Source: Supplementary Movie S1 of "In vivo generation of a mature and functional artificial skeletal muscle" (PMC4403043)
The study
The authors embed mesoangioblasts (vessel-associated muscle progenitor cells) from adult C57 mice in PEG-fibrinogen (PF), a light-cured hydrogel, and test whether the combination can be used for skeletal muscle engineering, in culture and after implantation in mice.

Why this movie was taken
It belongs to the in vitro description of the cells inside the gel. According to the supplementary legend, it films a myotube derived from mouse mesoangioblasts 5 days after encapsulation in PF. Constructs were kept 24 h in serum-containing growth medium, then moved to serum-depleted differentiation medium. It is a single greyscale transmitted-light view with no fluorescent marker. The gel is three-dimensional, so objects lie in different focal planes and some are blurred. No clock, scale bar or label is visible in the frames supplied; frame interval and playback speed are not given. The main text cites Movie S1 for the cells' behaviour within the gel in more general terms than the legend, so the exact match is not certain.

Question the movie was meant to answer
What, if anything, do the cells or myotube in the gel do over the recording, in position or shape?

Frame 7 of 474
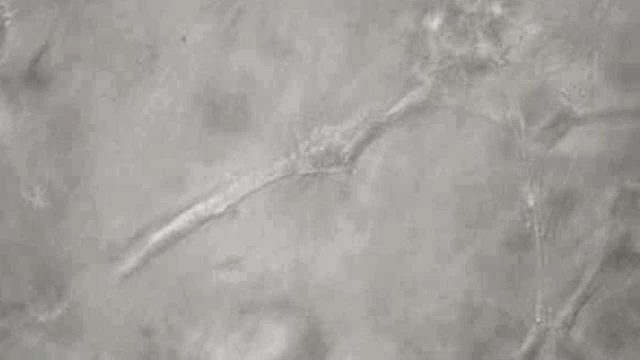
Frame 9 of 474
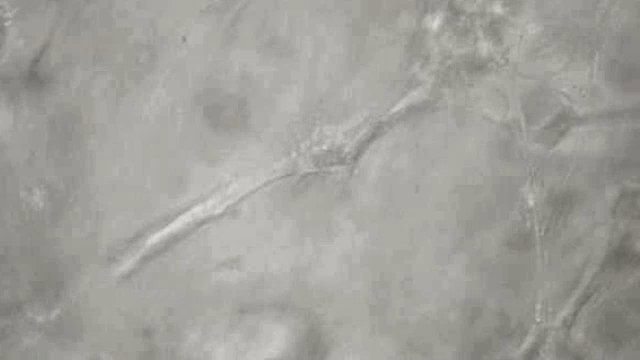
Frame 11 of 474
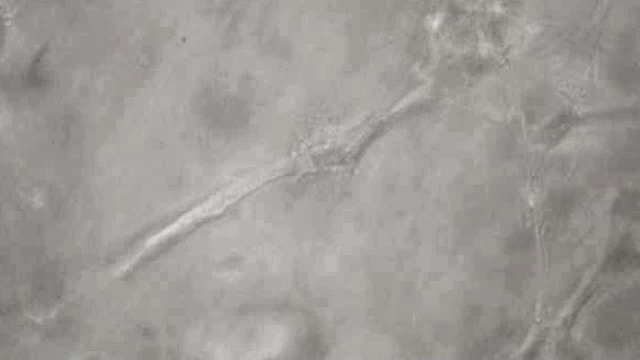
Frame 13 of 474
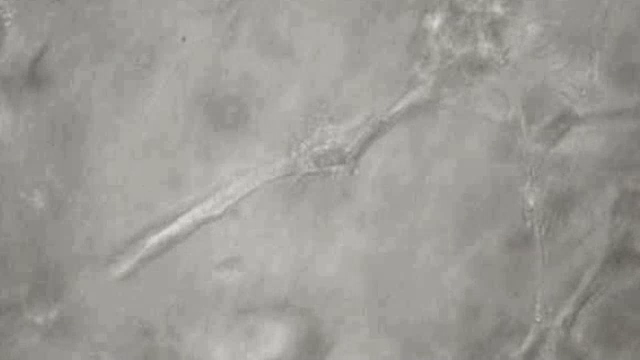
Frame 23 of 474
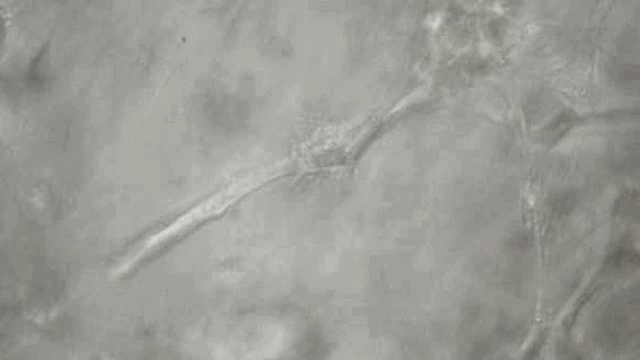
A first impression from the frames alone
One myotube alternates between rhythmic trains and long silences while staying fully contractile. Seen: four twitches at a spacing of 10 frames, a single one at 71, silence, a train of 14, silence, then two at 445 and 467. Twitches return at similar size after silences of about 90-120 frames. No innervation is described in the background and no stimulus is visible. Inference: the on-off control probably lies in excitation or calcium release, since the contractile machinery stays ready. The background does not mention spontaneous trains and gives no reason for their start or stop. Outside triggers such as illumination, temperature or medium movement cannot be excluded.

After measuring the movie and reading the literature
One gel-grown muscle fibre twitches in on-off bouts
In one film of one lab-grown mouse muscle fibre in a gel, 21 full-size twitches come in evenly spaced bouts separated by pauses of about eight to eleven beats, a kind of bursting already known in nerve-free cultured muscle; what switches it on and off was not tested.

What cannot be tested comes first. The cause of the on-off pattern needs voltage or calcium recording, blockers and controlled light, and the file has none of these. It also shows one fibre, with two long gaps.

What is seen is solid. The two ends of the myotube move towards each other at 21 events, by 5.5-8.0 pixels over a rest noise of 0.18, so the fibre itself shortens. The grouping is the one the first reader gave: four, one, gap, fourteen, gap, two. Of 20 intervals, 16 lie between 8 and 15 frames and four are longer, up to 123. Random firing does not give that many short intervals under any dead time tried (P <= 0.0001), although overall irregularity alone is only marginal against a pure Poisson process (P = 0.036).

The silences are genuine recordings: image noise stays live and no cut was found. Nothing in them exceeds 7% of a twitch. Isolated and post-gap twitches first looked smaller, but after local-baseline correction the four are 98-104% of the rest. Contractile readiness therefore holds, as far as four events can show.

Timing is coarse: every second frame is a duplicate and there is no clock. At an assumed 30 frames per second the pauses would last 3-4 s. The day-15 networks in both other culture movies pause too, but irregularly and as sheets; 0 of 2 repeats the regular train.

An upstream switch, most likely bursting membrane excitability, fits the all-or-none twitches. It stays inference. Evidence against an internal cause must be stated: two tiny brightness bumps are each followed within six frames by an isolated twitch (P = 0.003-0.06 depending on the test, chosen after seeing the data), while the long train starts without one. No clear jolt precedes the restarts, but one blurred spot slightly exceeds its noise before two of four.

The source paper already calls this a contracting myotube and reports spontaneous contraction; its text, Figure 1, source data and the supplementary legends read give no rate or pause (supplementary images could not be displayed). An earlier paper filmed a contracting myotube in the same gel (PMC3579757), and nerve-free myotubes are known to burst (PMC5095645). What is left as new is a measurement of a known behaviour in one fibre of this preparation. Its interest is low.

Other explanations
1. Calcium-release oscillator without action potentials, about 0.17. For: calcium changes are known to accompany such contractions. Against: synchrony and all-or-none size favour action potentials, but 2-frame sampling cannot exclude it.
2. External trigger (light, touch, flow, temperature), about 0.12, raised after the recheck. For: exposure steps at frames 5 and 11 fall in the first bout; the only two positive brightness bumps above 4 robust s.d. outside the exposure steps (0.28-0.38 of 154 grey levels, frames 63-65 and 441) are each followed within 6 frames by an isolated twitch. Chance: P = 0.003 or 0.011 (circular shift) for isolated onsets, 0.063 for any twitch; windows were chosen after seeing the data. Against: the 14-twitch train has no bump; change only about 0.2%. Brightness also dips at 35-37 and 47 without new twitches at 47. Jolt test: before 4 restarts, steps of most static regions stay inside silence noise; the blurred left spot exceeds it slightly at 2 of 4 (0.65, 0.70 against 0.56 px), and the nuclear region at 2 of 4 (0.39, 0.35 against 0.30; the myotube itself). No clear jolt; a small one is not excluded. Temperature untestable.
3. Drive from a coupled neighbour, about 0.08. For: coupling is documented. Against: no visible structure moves first; neighbours are pulled towards the myotube. Out-of-view drivers not excluded.
4. Splice, freeze, focus or stage artefact, below 0.02: opposite motion of the ends, live noise.
5. Calcium pulses continuing through silences, about 0.02: no calcium signal, so not directly excluded.
6. Hidden clock dropping beats: gaps/period 2.93, 8.42, 10.71, 1.86. Cannot tell.

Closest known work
Nearest in behaviour: PMC5095645 (opened). Nerve-free cultured rat myotubes contract spontaneously, with bursts of field potentials from day 3-4. Differs: rat, 2D, electrical. Nearest in preparation: PMC3579757 (opened), mesoangioblasts in the same 8 mg/ml PF gel with a movie of one contracting myotube; passages read give no timing, and its movie was not viewed.
What is left as new: only the measured beat interval, pause and twitch size of one myotube in this gel.
Also opened: PMC6190753, mouse primary myotubes with isolated contractions at day 4-7 and sparse or tonic spiking at day 19; PMC4273590, denervated fibres fibrillate through spontaneous sodium-channel action potentials; it cites Purves & Sakmann 1974, not opened. PMC7411013, PMC7712960, PMC4672046: contractile myotubes, no burst-pause analysis in the passages returned.

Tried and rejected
Frozen or spliced segments: none found. Bump at 361 as a small twitch: background moves too, fits keyframes. Smaller first twitches after a pause: in raw peaks, gone after baseline correction. Missed-beat clock: not testable. First random null with a 9-frame dead time: too long, replaced. Mechanical jolt before restarts: no clear one. Brightness bumps as triggers: not rejected, suggestive and post hoc. Sub-threshold twitches in silences: none above 7%. Slow biological state: unsupported; the two long gaps are only about 8 and 11 beats.

